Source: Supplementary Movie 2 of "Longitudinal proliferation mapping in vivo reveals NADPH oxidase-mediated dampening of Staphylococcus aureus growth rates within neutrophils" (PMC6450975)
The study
The authors built a fluorescent reporter to measure how fast Staphylococcus aureus grows inside living tissue, and use it at different times during a skin infection in mice.

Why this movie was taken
It compares the reporter at two times after infection. Anaesthetised B6 albino mice were infected in the ear skin with S. aureus carrying pKikume, which constantly makes the protein mKikumeGR. This is green when made and is switched to red by violet (405 nm) light. After the switch, newly made protein is green, and existing red protein is diluted when bacteria divide; bacteria that do not divide are expected to stay red. Left: ear photoconverted and imaged 3 h post infection (p.I.). Right: the same at 16 h p.I. Host cells are not labelled. Intravital 2-photon microscopy, starting after photoconversion; the matching figure uses projections of 20 slices 2 µm apart. The printed clock reads 58 min in the last frame; the frame interval is not stated. Scale bar 15 µm.

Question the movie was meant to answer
How do the red and green signals of the bacteria behave over about an hour after photoconversion, and does this differ between the two infection times?

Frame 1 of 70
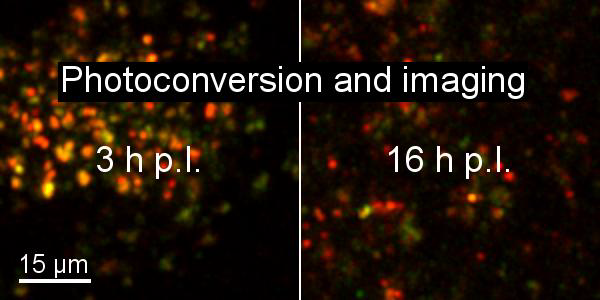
Staphylococcus aureus has been seeded into the dermis of the mouse ear, where each coccus, about 1 µm across, takes up nutrients, makes protein and divides while unlabelled host cells share the space. Every bacterium constantly makes mKikumeGR, and violet light has just converted much of that stock, marking the protein that existed at time zero. From here a growing coccus should split its converted protein between daughters while adding unconverted protein, so the converted share should fall generation by generation. The two signals report different things: unconverted protein reports synthesis, and only loss of the converted pool reports division. With this same reporter in macrophages, some cocci that were not seen to divide still regained unconverted protein (PMC9600638). In other work, neutrophils enter infected skin within hours, so the 3 h and 16 h populations probably face different nutrient supply and immune pressure.

At this starting point, the 3 h bacteria form a dense cluster of bright spots 1–2 µm wide, each probably one coccus or a few unresolved ones. Many hold both protein forms, and fainter, mostly unconverted spots lie at the cluster's edge. The 16 h bacteria are spread more thinly and are dimmer, and more of them carry mainly converted protein. The mixtures probably reflect incomplete conversion, perhaps uneven with depth, so one frame cannot rank growth; the change within each population will be the test.

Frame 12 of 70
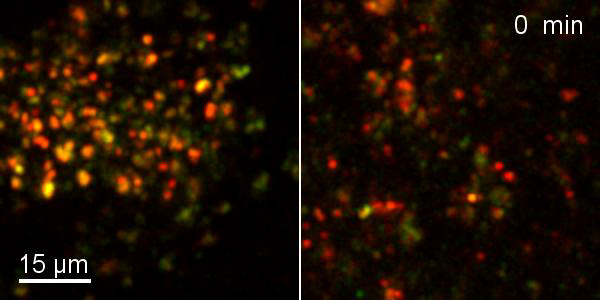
The bacteria have not moved or changed their protein mix, because no biological time has passed: the clock reads 0 min, and every coccus visible before is in the same place with the same balance of converted and unconverted mKikumeGR. This is the baseline against which growth will be judged.

With the captions gone, more of each population is visible. At 16 h, the bacteria are not only scattered singles. Some sit in small groups, including a string about 10 µm long that holds mostly converted protein. Such a group could be daughters that stayed together after earlier divisions, or cocci gathered in or on a phagocyte; with host cells unlabelled, the movie cannot separate these. At 3 h, the newly visible cocci fit the same dense cluster, with both protein forms in many and mainly unconverted protein in some at its edge. That unconverted protein was there at the start, so it cannot be counted as new synthesis.

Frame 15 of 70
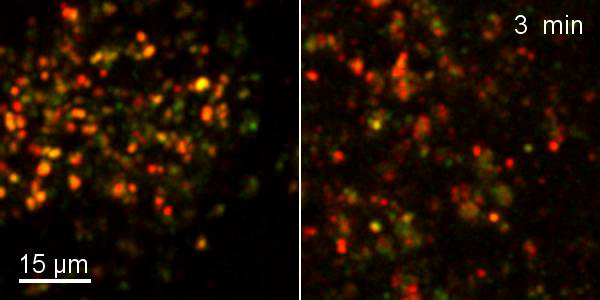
The bacteria are being moved around, but their mKikumeGR balance has not measurably changed, as expected: even fast-growing S. aureus needs roughly 25–30 min to double, so three minutes allows little new protein or dilution.

At 3 h, the cocci largely keep their neighbours, and many groups can be followed as the cluster shifts slightly. A few touching bright spots rearrange and come apart by a micron or two. That looks more like cocci being jostled, or moving through the focal depth, than division, since their converted protein does not halve.

At 16 h, the bacteria reshuffle much more. The string of mostly converted cocci has already broken up by 1 min, and many single spots cannot be matched from minute to minute, although one elongated group persists. This weakens the idea that the string was daughters stuck together. S. aureus cannot swim, so motile phagocytes are probably carrying some cocci, but tissue or focus shifts could contribute.

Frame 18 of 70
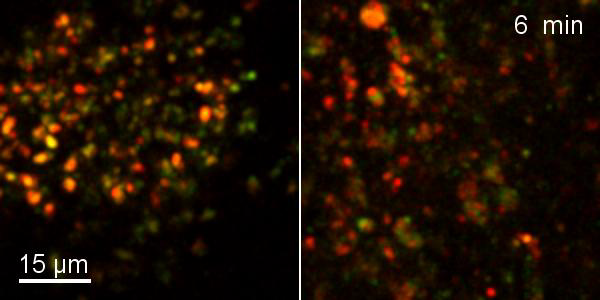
At six minutes neither population has had time for a division cycle, and the mKikumeGR balance has not shifted clearly in either. Transport still explains most of the change. At 16 h, a compact, round body about 5 µm across and rich in converted protein has come into view at the margin over the last few minutes. It is far too large for one coccus, so it is probably a packed group of bacteria, perhaps inside a phagocyte. Fainter, rounded groups of mixed signal, also several microns wide, persist nearby while single spots come and go. This fits cocci gathered in host cells, although a free microcolony would look similar.

At 3 h, the cluster stays together, with many neighbours still recognisable. One spot with both protein forms brightens sharply and fades within about a minute, and a similar one appears several microns away. Synthesis and dilution cannot act that fast, so these cocci probably moved through the focal depth.

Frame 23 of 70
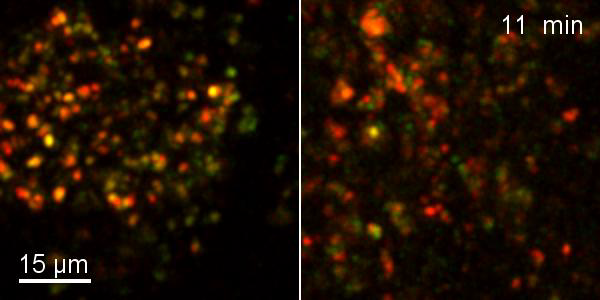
Eleven minutes is perhaps a third of a fast S. aureus generation, and growth still cannot be separated from movement in either population. At 3 h, the bacteria look held in place: one bright coccus or pair with both protein forms stays among the same neighbours, apart from a one-minute dropout, and many others can be followed as they shift by a micron or two. Near the cluster's edge, a spot has gained unconverted signal and kept it since 7 min. New synthesis could contribute, but the change came within a minute, so an overlapping neighbour or a shift in depth is more likely.

At 16 h, the large body rich in converted protein stays put and becomes lobed and less round while smaller spots around it reshuffle. Its lobes support a packed group of cocci, whether inside a phagocyte or free. It remains mostly converted, as expected without growth, but it is too early to call it non-dividing.

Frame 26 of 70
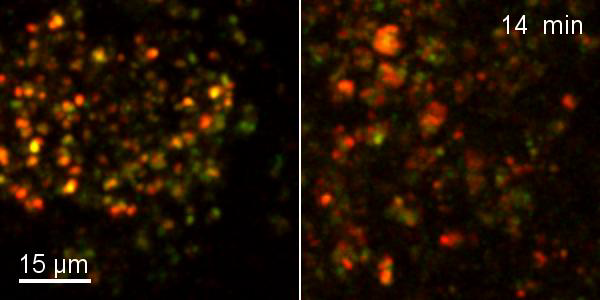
At 14 min the bacteria are still mainly being repositioned, and neither population shows a sustained shift in mKikumeGR balance. At 16 h, cocci rich in converted protein now form several rounded groups about 4–6 µm across. The largest dims and spreads at 13 min, then a compact body appears a few microns away; below it, a diffuse patch likewise looks rounder. Recovery within a minute points to movement through depth or repacking rather than growth, so the earlier lobing may also be partly a depth effect. A mostly converted group, if it is the same one throughout, travels about 5 µm while a mixed group nearby barely moves. Such uneven motion favours carriage by separate phagocytes over a whole-tissue shift, though the host cells remain unseen.

At 3 h, the cluster deforms slightly but keeps many neighbours together. A few cocci gain signal from unconverted protein, but abruptly or with flicker, so new synthesis is not yet demonstrated.

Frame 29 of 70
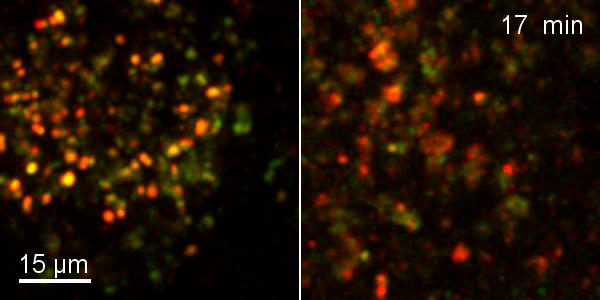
At 17 min, roughly half to two-thirds of a fast S. aureus generation, the bacteria are still mostly being shifted and repacked. At 16 h, the largest body rich in converted protein loses its round outline within a minute and resolves into several lobes. The group below it disperses at 15 min and a compact one is there at 16 min. A third rounded group briefly shows a brighter rim around a dimmer centre, then widens to about 7 µm. Clumps changing shape this fast fit cocci packed in separate phagosomes of a deforming phagocyte, but changing depth could also do it. Most of these groups also move the same way by about 1–5 µm, so tissue drift contributes more than my last note allowed, although the unequal distances leave room for carriage by cells.

At 3 h, the cluster keeps its outline and many neighbours, but its outer lower flank starts to fill with a fine haze of small, unconverted-rich cocci. Converted signal rises there too, by nearly as large a fraction, so part of this is probably bacteria coming into view; synthesis would have to keep shifting the balance after the haze has appeared. A patch just outside the edge also looks brighter in unconverted protein and faces the same test.

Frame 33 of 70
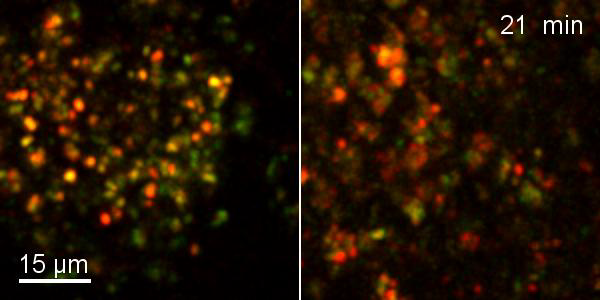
At 21 min, still short of one fast S. aureus generation, the 3 h bacteria begin to show a shift in mKikumeGR balance. The cluster's ratio of unconverted to converted signal, near 0.49 for the first twelve minutes, has reached about 0.56. The rise is confined to the outer side, while the inner cocci stay at their early value, so protein synthesis is probably ahead there. A gain of this size is less than one doubling would give, and mixing of cocci by depth changes could add to it. The unconverted patch just outside the edge fluctuates and is dimmer at 21 min, which weakens it as a site of synthesis. A mainly unconverted spot below the cluster brightens more gradually, but it also shifts position and may be coming into focus.

At 16 h, the balance has hardly moved and repacking continues. Two neighbouring groups rich in converted protein stay together throughout: the upper one separates into two side-by-side lobes by 18 min and keeps them, while the lower one lengthens from round to oval. Both gain unconverted signal at 18 min and mostly lose it a minute later, too reversible for synthesis. The wide group nearby instead breaks into spots, partly regroups and dims. Such uneven behaviour fits separate loads of cocci in deforming phagocytes, though depth changes could contribute.

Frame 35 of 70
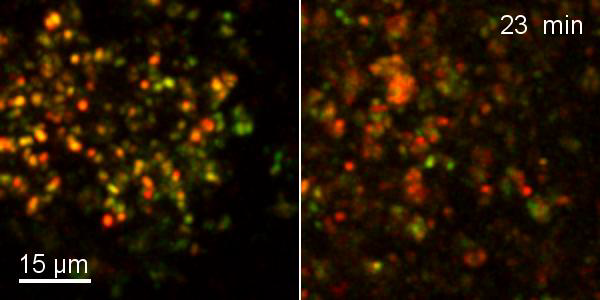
At 23 min, the 3 h bacteria hold and slightly extend their shift toward unconverted mKikumeGR, still on the outer side of the cluster, while the inner cocci keep their starting balance. That gradual change is easier to read than any single spot: the unconverted patch outside the edge brightens and resolves into spots again, while the spot below that I noted at 21 min fades, so individual gains and losses mostly reflect cocci entering and leaving view.

At 16 h, most recognisable bacteria, single cocci and groups alike, shift in the same direction by about 3–6 µm, pointing mainly to tissue drift. On top of that, the two touching groups rich in converted protein draw into a column, then a compact, grainy body with a dimmer, mixed cap. This fits repacking in a deforming phagocyte, though depth changes could mimic it. Nearby, two compact, mainly unconverted spots about 4 µm apart become distinct within two minutes. Such cocci may have been making protein or escaped full conversion, but they appeared too fast for synthesis in place and probably entered the imaged depth.

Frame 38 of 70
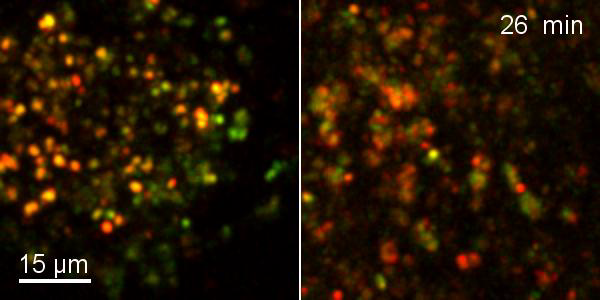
At 26 min, about the time a fast S. aureus needs for one doubling, the 3 h cluster has shifted further toward unconverted mKikumeGR, to about 0.62 of the converted signal from 0.49 at the start. The change remains graded: it is strong on the outer flank and absent among the inner cocci, many of which keep both protein forms and their neighbours. Part of the latest step is a loss of converted-rich cocci from view, because several mixed cocci along the lower margin fade while fainter unconverted signal spreads there. A compact, mainly unconverted spot also appears beside the edge patch within a minute, too abruptly for synthesis.

At 16 h, the bacteria have also gained slightly in unconverted share, but the step came with the tissue drift of the last few minutes, so a different set of cocci in view could explain it as well as weak synthesis. The compact body rich in converted protein loosens into a broader, lobed group, probably by repacking. Of the two mainly unconverted spots nearby, only one obvious spot remains, now mixed, so they were not a stable sign of growth. A rounded, dim-centred group resolves into touching converted spots almost in place, fitting clustered cocci changing arrangement or depth. Both protein forms persist side by side, so these bacteria differ in conversion or growth history.

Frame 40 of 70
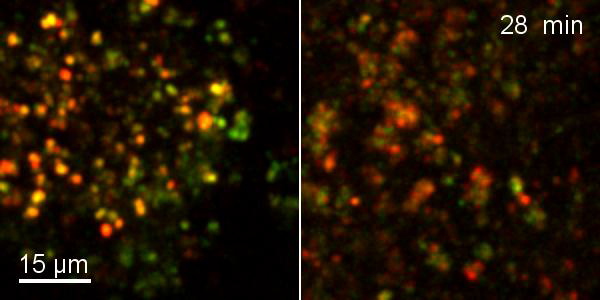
At 28 min, the 3 h bacteria hold the raised unconverted share they had two minutes ago, with the outer flank still ahead of the interior, so the shift is not a passing flicker. The cluster and the unconverted-rich group at its edge hold their places. One mixed coccus appears to elongate and shift about 4 µm while close neighbours stay, suggesting local displacement, perhaps by a host cell. The elongation could be a pair coming into view; it does not establish division.

At 16 h, recognisable groups drift the same way by about 2–4 µm. A mostly converted coccus and the unconverted-rich bodies on either side of it travel together, so very different protein histories sit within a few microns. Uneven conversion over long distances would not easily explain that, but differences in earlier synthesis could, as could cocci overlapping at different depths. The mixed spot I singled out at 26 min is gone a minute later, too fast for dilution. Nearby, a diffuse converted group tightens into an oval about 5 µm long, probably by repacking or refocusing.

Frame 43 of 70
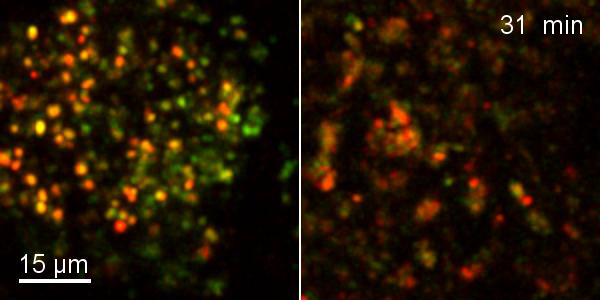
At 31 min, when a fast-growing coccus could have just completed one doubling, the 3 h bacteria on the cluster's outer lower flank carry almost as much unconverted as converted signal, against about half at the start. The haze there has strengthened over several minutes, which sustained mKikumeGR synthesis would produce. The cluster holds nearly still until 30 min, then shifts within a minute by about 2–4 µm, inner cocci generally farther than those at the edge. This fits sudden tissue displacement with some deformation. More mixed and unconverted cocci appear with the jolt in several parts of the cluster, so that particular step is probably a depth change laid over the slower trend. Many inner cocci still hold substantial converted protein.

At 16 h, the balance stays close to its value at 26 min. Cocci rich in converted protein spread from a compact patch into a dim-centred, lobed ring about 10 µm across. That is roughly neutrophil-sized, so bacteria packed around an unlabelled nucleus is plausible but unproven. Nearby, the converted coccus and its unconverted-rich neighbours remain together, making chance overlap less likely and real differences between cocci more likely.

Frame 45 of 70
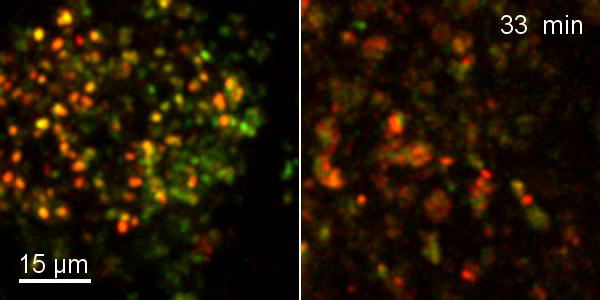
At 33 min, converted cocci at 16 h are being repacked again, still too fast for growth to explain. The dim-centred ring opens within a minute into a compact upper body about 5 µm long and a band about 11 µm wide below it, and the two stay apart. A ring that short-lived weakens my suggestion of cocci packed around a neutrophil nucleus; separate bacterial loads in one or more moving phagocytes, or a shift in depth, fit better. The upper body gains a mixed centre at 32 min and mostly loses it a minute later, which is too reversible for synthesis. The converted coccus keeps its place between its unconverted-rich neighbours, so that contrast in protein history is holding.

At 3 h, unconverted mKikumeGR has drawn level with converted signal in the cluster's outer lower flank, and it has outlasted the jolt by two minutes. Because the climb began well before the jolt, ongoing synthesis is the likelier main cause, although newly exposed cocci add to it. Most brighter inner cocci keep both protein forms and their neighbours through small shifts.

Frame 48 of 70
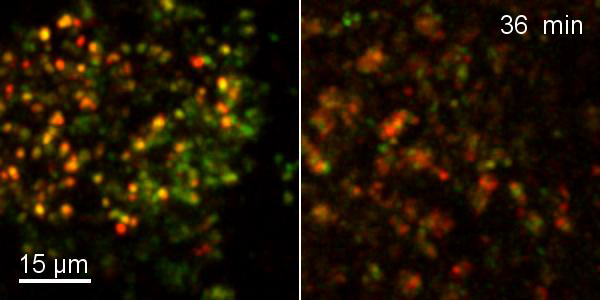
At 36 min, somewhat beyond one fast S. aureus doubling time, the 3 h bacteria still show their most durable unconverted signal in the cluster's outer lower part. It persists in all three minutes and looks a little broader toward the cluster's interior, as local mKikumeGR synthesis would predict. However, a mixed column of cocci beside it breaks up at 34 min, so newly exposed bacteria could also contribute. Elsewhere, a bright mixed coccus or pair becomes lobed at 35 min, then dims and elongates; a pair turning or leaving focus explains this as well as division does. Many neighbours keep their converted protein.

At 16 h, the upper converted-rich body stretches obliquely to about 7 µm, while the band below loosens into spots, again probably repacking or depth change. The converted coccus between unconverted-rich neighbours fades at 34 min and is no longer distinct at 36, although its neighbours remain recognisable. I can therefore no longer say that contrast is holding, but the loss is too abrupt for dilution.

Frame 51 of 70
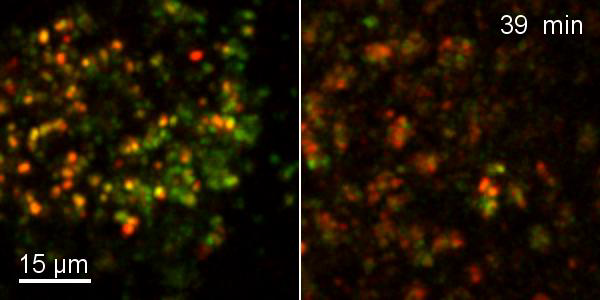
At 39 min, about one and a half fast S. aureus generations, the 3 h cluster still carries its unconverted mKikumeGR in the outer lower part, where patches stay dense for all three minutes. The balance keeps edging toward unconverted protein there and among the inner cocci, and nearly half of all distinguishable bacterial spots now hold more unconverted than converted signal, against about a tenth at the start. That favours continuing synthesis across the population. Growth is probably uneven: a coccus or tight pair near the upper outer side keeps almost purely converted protein throughout, beside unconverted-rich bacteria. On the inner side, a compact mixed pair is replaced within a minute by an arc about 8 µm long, too fast for division, so cocci moved or came into focus.

At 16 h, the oblique converted-rich body narrows, then becomes compact and upright, again fitting repacking. Elsewhere, one unconverted spot beside converted cocci becomes two about 3 µm apart within a minute, also rearrangement rather than division. Another group holds converted cocci against unconverted-rich neighbours from 37 min onward. Most recognisable groups remain rich in converted protein, consistent with slow growth but not proof of it.

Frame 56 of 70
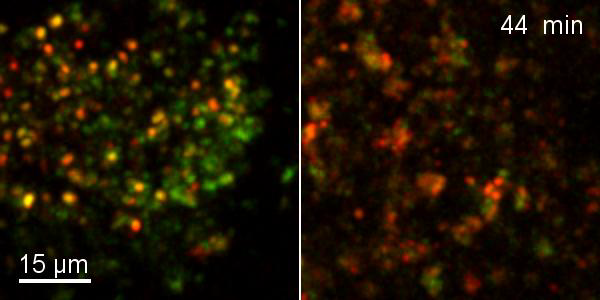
At 44 min, when a fast S. aureus could be well into its second generation, the 3 h bacteria look more dominated by unconverted mKikumeGR, because converted protein is now being lost faster than unconverted protein. In the outer lower patch, unconverted signal stays roughly level while converted signal drops by about a sixth in four minutes; inner cocci also lose converted signal faster and small unconverted spots become noticeable among them. Division diluting the old pool while synthesis replaces the rest would do this. Depth changes could add to it, and selective bleaching is less likely because the 16 h bacteria show no such loss over the same minutes. The nearly pure converted coccus on the upper outer side holds until 43 min and is gone a minute later, so it probably left the imaged depth.

At 16 h, groups stay rich in converted protein with no comparable drift, as expected if most cocci divide slowly. The central body becomes compact with a mixed cap, then spreads into lobes within a minute, while a neighbour tightens and travels about 5 µm, much farther than it does. This again suggests separate carriage or local tissue deformation. The mixed-history group persists, but its unconverted cap shrinks and shifts.

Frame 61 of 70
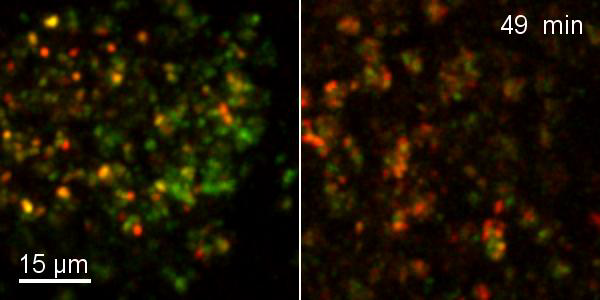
At 49 min, enough for one and a half to two fast generations, the 3 h bacteria keep their unconverted mKikumeGR enrichment in the outer lower patch. It stays dense every minute while individual spots within it rearrange, as expected if growing cocci there keep making protein and diluting the old pool, although it is not clearly stronger than at 44 min. Growth still looks uneven. At the cluster's lower margin, one strongly converted coccus or tight pair has been recognisable for about half an hour, and its unconverted share has stayed low while the population around it shifted. It sits beside an unconverted-rich neighbour, so the two probably differ in synthesis and growth, and the drift of the population is not simply an optical change affecting every coccus alike.

At 16 h, nearly all bacterial signal fades at 46 min and many groups return close to their old places a minute later. Both protein forms drop together, so the tissue probably shifted briefly in depth; neither killing nor dilution could reverse so fast. After this, the central converted-rich body is narrow and upright, about 8 µm long, while the mixed-history group keeps its converted cocci against an unconverted-rich end. Converted protein still dominates most groups, consistent with slower division.

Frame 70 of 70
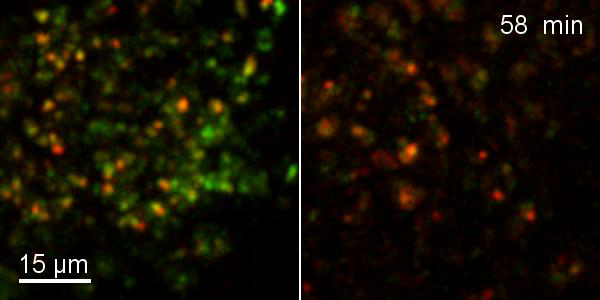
By 58 min, enough for about two fast generations, the 3 h bacteria have nearly doubled their unconverted-to-converted signal ratio, from about 0.49 to 0.93. Their densest unconverted mKikumeGR remains in the outer lower patch, visible each minute while individual spots rearrange, and the inner cocci have moved the same way but less far. Sustained synthesis with dilution by division fits best, although regained unconverted protein by itself would prove only synthesis. Many inner cocci remain mixed, and a strongly converted one at the lower margin lasts until at least 53 min before becoming less distinct, so growth is probably uneven.

At 16 h, bacteria in most groups still hold mainly converted protein. The narrow central body separates into two columns at 52 min, then becomes a compact group about 4 µm wide; the group below it rounds up by 53 min and persists, perhaps packed in a phagocyte. The mixed-history group disperses by 51 min. Overall signal fades with both protein forms falling together and no gain in unconverted share, suggesting depth change or bleaching rather than growth. The contrast supports slower protein synthesis and probably slower division at 16 h, though unequal starting mixtures and shifting depth prevent a rate estimate.

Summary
S. aureus constantly makes mKikumeGR, and violet light marks the existing stock. Growing cocci should then add unconverted protein and split the converted pool between daughters. At the start, the 3 h bacteria formed a dense cluster holding mostly mixed protein, while the 16 h bacteria were spread more thinly and more often rich in converted protein. For about the first 14 min neither population's balance changed clearly. From about 17–21 min the 3 h cluster shifted steadily toward unconverted protein, first on its outer side; the inner cocci followed after about 30 min. Its unconverted-to-converted signal ratio nearly doubled, from about 0.49 to 0.93, and reached about 1.5 on the outer lower flank. Early on unconverted signal rose; after about 40 min converted signal fell faster than unconverted, as dilution would cause. At 16 h, groups drifted and repacked within minutes, the ratio rose only from about 0.4 to 0.5, with much of that step during tissue drift, and converted protein dominated most groups to the end as total signal faded. No individual division could be followed at either time.

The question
The movie answers this largely. At 3 h, the bacteria shift from mainly mixed or converted protein (frames 1 and 23) toward unconverted protein (frames 48 and 70), as expected from synthesis and division. At 16 h, converted protein still dominates most groups at 58 min, with only a small gain in unconverted share and none after about 36 min, fitting slower growth. Three other 3 h fields from the same study shift the same way over an hour. Selective bleaching is an unlikely cause, because both protein forms fade together at 16 h and because unconverted signal itself more than doubles on the 3 h outer flank. Limits remain: the populations began with unequal mixtures, cocci moved through the imaged depth, and there is only one 16 h field. Regained unconverted protein reports synthesis; with the same reporter, cocci in macrophages regained it without visible division (PMC9600638). So the movie gives neither a division rate nor proof that the 16 h bacteria stopped dividing.

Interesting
First, the 3 h cluster recovers unevenly: its outer lower flank, a dense haze of fine cocci, gains the most unconverted protein (frames 48 and 70). Better access to nutrients or oxygen at the edge is one idea, but in the study's other 3 h fields densely packed bacteria end with more unconverted protein than scattered or fringe ones, so growth as tightly packed microcolonies is at least as likely. Confidence is high for the pattern and low for the cause, because the flank and the dense regions began somewhat less converted. Per-coccus ratios in full stacks, with an oxygen or nutrient-stress reporter, would test it.

Second, 16 h bacteria form groups about 4–7 µm across that reshape within a minute and sometimes travel unequally. Phagocytes may be carrying them: in the same study's movie with labelled neutrophils, bacterial signal overlaps moving neutrophils from about 4 h after infection. Tissue drift and refocusing contribute here. Confidence is low to moderate; labelled neutrophils and macrophages, or neutrophil depletion, would test it.

Third, slow and active bacteria seem to share one microenvironment. At 3 h, a strongly converted coccus or pair at the lower margin kept its low unconverted share from about 16 min to past 50 min while the population around it shifted (frames 38 and 61 show it). At 16 h, a converted coccus lay between unconverted-rich bodies for several minutes (frame 38). Uneven conversion or overlap in depth could mimic the second case more easily than the first. Confidence is moderate at 3 h and low at 16 h; baseline ratios before and after conversion, plus a division-dilution reporter, would test it.

